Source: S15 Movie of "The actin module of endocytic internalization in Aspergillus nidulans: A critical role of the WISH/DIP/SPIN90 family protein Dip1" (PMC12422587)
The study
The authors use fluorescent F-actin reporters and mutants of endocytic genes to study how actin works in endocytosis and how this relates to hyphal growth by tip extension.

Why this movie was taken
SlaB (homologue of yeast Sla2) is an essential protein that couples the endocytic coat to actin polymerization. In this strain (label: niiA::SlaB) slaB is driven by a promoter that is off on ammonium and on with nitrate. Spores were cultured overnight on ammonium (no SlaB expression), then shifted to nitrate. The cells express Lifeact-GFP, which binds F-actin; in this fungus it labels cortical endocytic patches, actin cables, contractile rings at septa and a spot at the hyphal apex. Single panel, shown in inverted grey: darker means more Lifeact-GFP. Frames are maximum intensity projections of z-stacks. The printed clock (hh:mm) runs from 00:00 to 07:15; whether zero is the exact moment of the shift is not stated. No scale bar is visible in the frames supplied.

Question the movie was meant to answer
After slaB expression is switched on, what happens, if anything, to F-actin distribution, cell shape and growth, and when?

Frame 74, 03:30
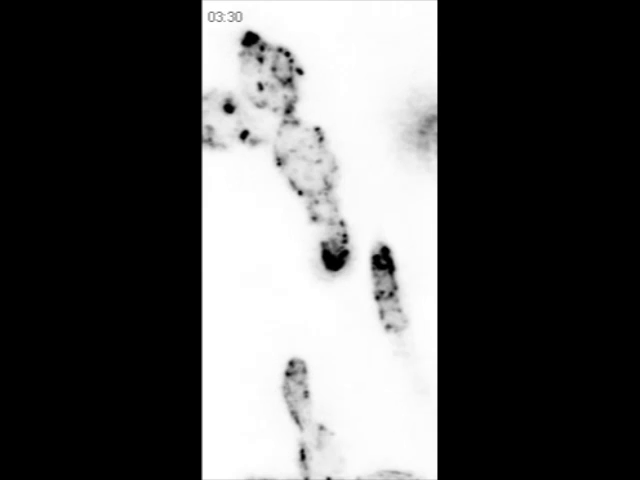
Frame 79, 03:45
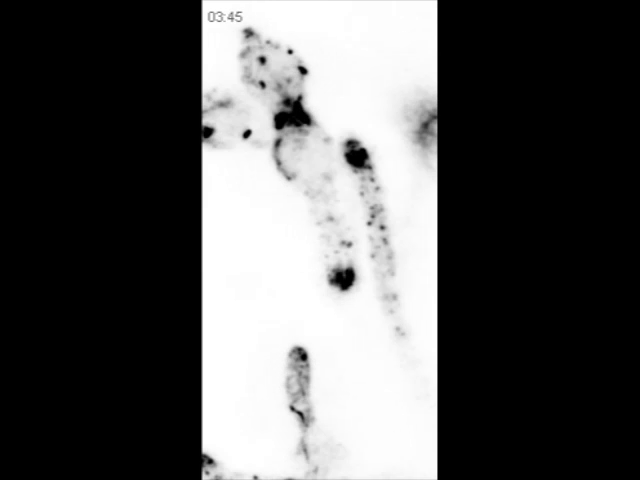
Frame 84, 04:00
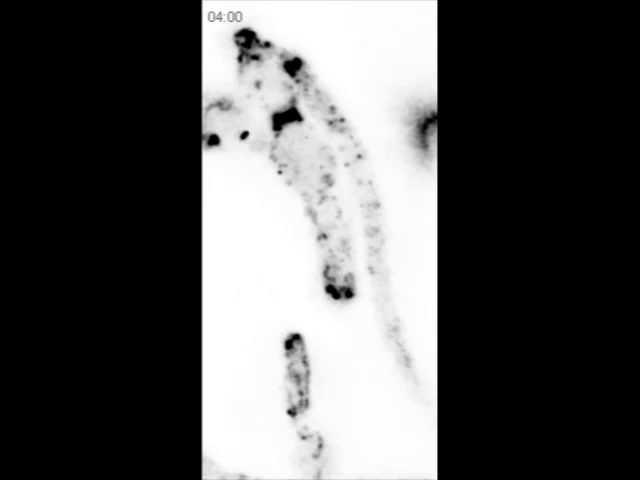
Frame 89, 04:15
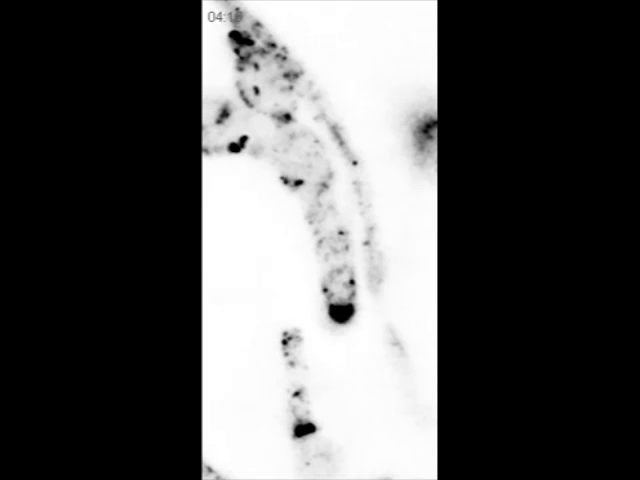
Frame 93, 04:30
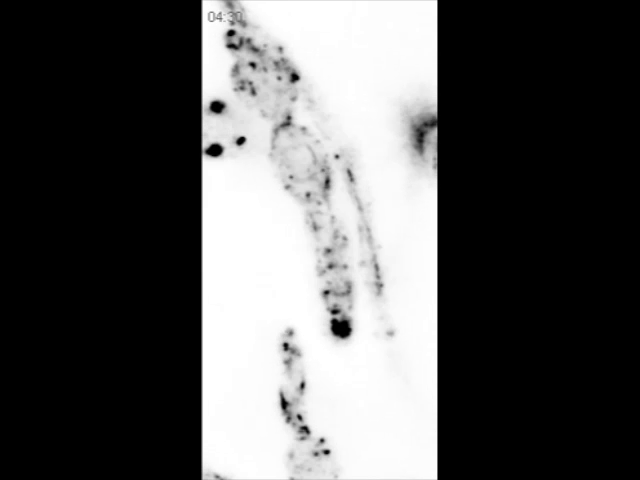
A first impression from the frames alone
Mobile F-actin clumps in the neighbour meet, stay lobed and tumble as one body while the cortex loses its puncta. Seen: from 03:30 large smooth foci appear in the neighbour and change position at each sample. Two abut at 05:30. After a gap at 05:45, one larger oval is present at 06:00. It is elongated or two-lobed at 06:15 and lies at clearly different orientations at 06:45, 07:00 and 07:15. The rest of the cell becomes almost free of puncta. Known: yeast lacking Sla2-type coupling or actin-patch kinase control accumulates abnormal endocytic actin assemblies, and quiescent yeast forms actin bodies. Inference: these may be unanchored, cohesive F-actin bodies that stick together without rounding up, so gel-like rather than liquid, and that absorb actin otherwise used in patches. The notes recorded their growth, but not the rotation or the lack of relaxation into one sphere. A dying cell remains possible.

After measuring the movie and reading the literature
Large actin clumps roam one fungal cell
In one fungal cell at the edge of the picture, which showed no outgrowth in view, actin gathered into two large roaming clumps that touched and were later seen as one larger lobed mass while most of the cell's small actin spots disappeared, but the film cannot show whether the clumps joined or turned as one solid body.

The central claim, that two clumps fused and tumbled as one body, cannot be established. Two clumps touch in 1 of 1 pair (05:30); fusion is seen in 0 of 1, because the object is almost fully outside the panel at 05:45 and clipped at 06:00 and 06:15. Only 3 of the 6 later samples are unclipped. At 06:30, which the first reader omitted, the body is nearly round and smaller (264 px) than at 05:30 (296) and 06:45 (386), at every threshold and with sharp edges. An end-on rod, a missing partner, or overlap in depth all fit. About 60% of body pixels are saturated. A clump also touches a static focus without staying with it.

What remains is real, in one cropped cell. The movie has 30 samples, 15 min apart. From 03:30 compact F-actin foci appear and relocate; by 07:15 one lobed mass covers 413 px. Growth is not steady: the smaller focus fluctuates between 96 and 150 px from 04:15 to 05:15. Strong puncta fall from 1.4-3.0 to 0-1.0 per 1000 px from 04:15, while the upper cell of the recovering pair keeps them. The static focus stays saturated until 06:15, so defocus does not explain that part; it dims in the last four samples, where the control fails. Weak puncta remain to 06:15, so 'almost free of puncta' is too strong before then.

Compact roaming clumps occur in 1 of 4 cells readable from early on. The bottom cell, which grew a tip, makes rearranging F-actin bars and rings of similar area (269-515 px). Large F-actin assemblies are therefore not proof of failure or of missing SlaB. None of 4 other movies shows roaming clumps, but none follows such a cell for hours.

The paper reports persistent cortical clumps in slaB-repressed germlings and recovery of the central pair. In S14 the clumps are 1.3-2.0% of cell area, against roughly 10% here. Fig 6H shows only unmarked fragments of this neighbour.

The nearest opened paper reports large, motile actin clumps in yeast with unphosphorylated Pan1. What is left as new is one descriptive case in A. nidulans. My inference, about 40%, is detached endocytic-type clumps in a cell showing no outgrowth in view; a dying cell, ordinary caps or rings, and reporter effects remain open. Viability, SlaB level, composition and stiffness are untested. The original z-stacks, unsaturated and uncropped, would settle contact versus overlap.

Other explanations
1. Terminal actin aggregation in a dying cell, unrelated to SlaB: fits dimming and no outgrowth in view; against: clumps change and move for over 3 h. No viability test. About 25%. 2. Normal F-actin reorganization (wandering polarity caps, contractile rings or bars seen obliquely or end-on): fits relocation and changing outline, and the bottom cell and the pair do form large bars and caps; against: smooth compact bodies, no cortical position when crossing the cell centre, falling puncta. About 20%. 3. Quiescence-type actin bodies: in yeast they disappear within minutes of re-feeding; here clumps appear hours after the shift. About 5%. 4. Vacuolar or Lifeact-driven aggregates: the niiAp::slaB strain carries Lifeact-GFP from an inuA promoter; no reporter-free control, and no vacuole outline seen. About 10%. Fusion versus overlap is a separate question and is undecided: one rod seen end-on, one body out of view, and two overlapping bodies all fit 06:30.

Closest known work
Nearest: PMC4775215 (opened by passages): pan1-18TA and ark1/prk1-inhibited yeast form large cytoplasmic actin clumps with endosomes; movement is sensitive to a formin inhibitor. Same: large motile actin clumps with defective endocytosis. Differs: yeast, kinase/Pan1 lesion, markers and drugs. Left as new: one descriptive case in an A. nidulans slaB-conditional culture; no new mechanism. PMC8628263 (opened by passages): Sla2 localizes to such clumps and the actin-binding domains of Pan1, Sla2 and epsins matter for cable aggregates. PMC2440520 (opened by passages): actin bodies vanish within minutes of re-feeding. PMC5349021 (opened by passages): actin bodies enriched in non-quiescent stationary cells and reorganized before rebudding. PMC5338921 (opened by passages): repressible slaB in A. nidulans; no such clumps in passages read. PMC4114835 (opened by passages): endocytosis in yeast mutants; no such clumps in passages read. The 2010 A. nidulans SlaB paper was not returned by the search.

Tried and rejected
Rotation from long-axis angles: rejected (15-min gaps, clipping, saturation, round 06:30 outline). Fusion from area: does not balance (296, clipped, clipped, 264, 386 px). 06:30 drop as defocus: rejected for the body (edge gradient 50, all thresholds), although the static focus is dim then. Loss of focus as the reason for fewer puncta: rejected for 04:15-06:15, not for the last four samples. Global bleaching or scaling: rejected, the upper cell keeps its puncta. Complete loss of puncta: rejected, weak puncta remain to 06:15. Steady growth: rejected, areas fluctuate between 04:15 and 05:15. Large F-actin assemblies as specific to a non-growing cell: rejected, the bottom cell has them too. Right-edge mass as a replicate: not accepted.

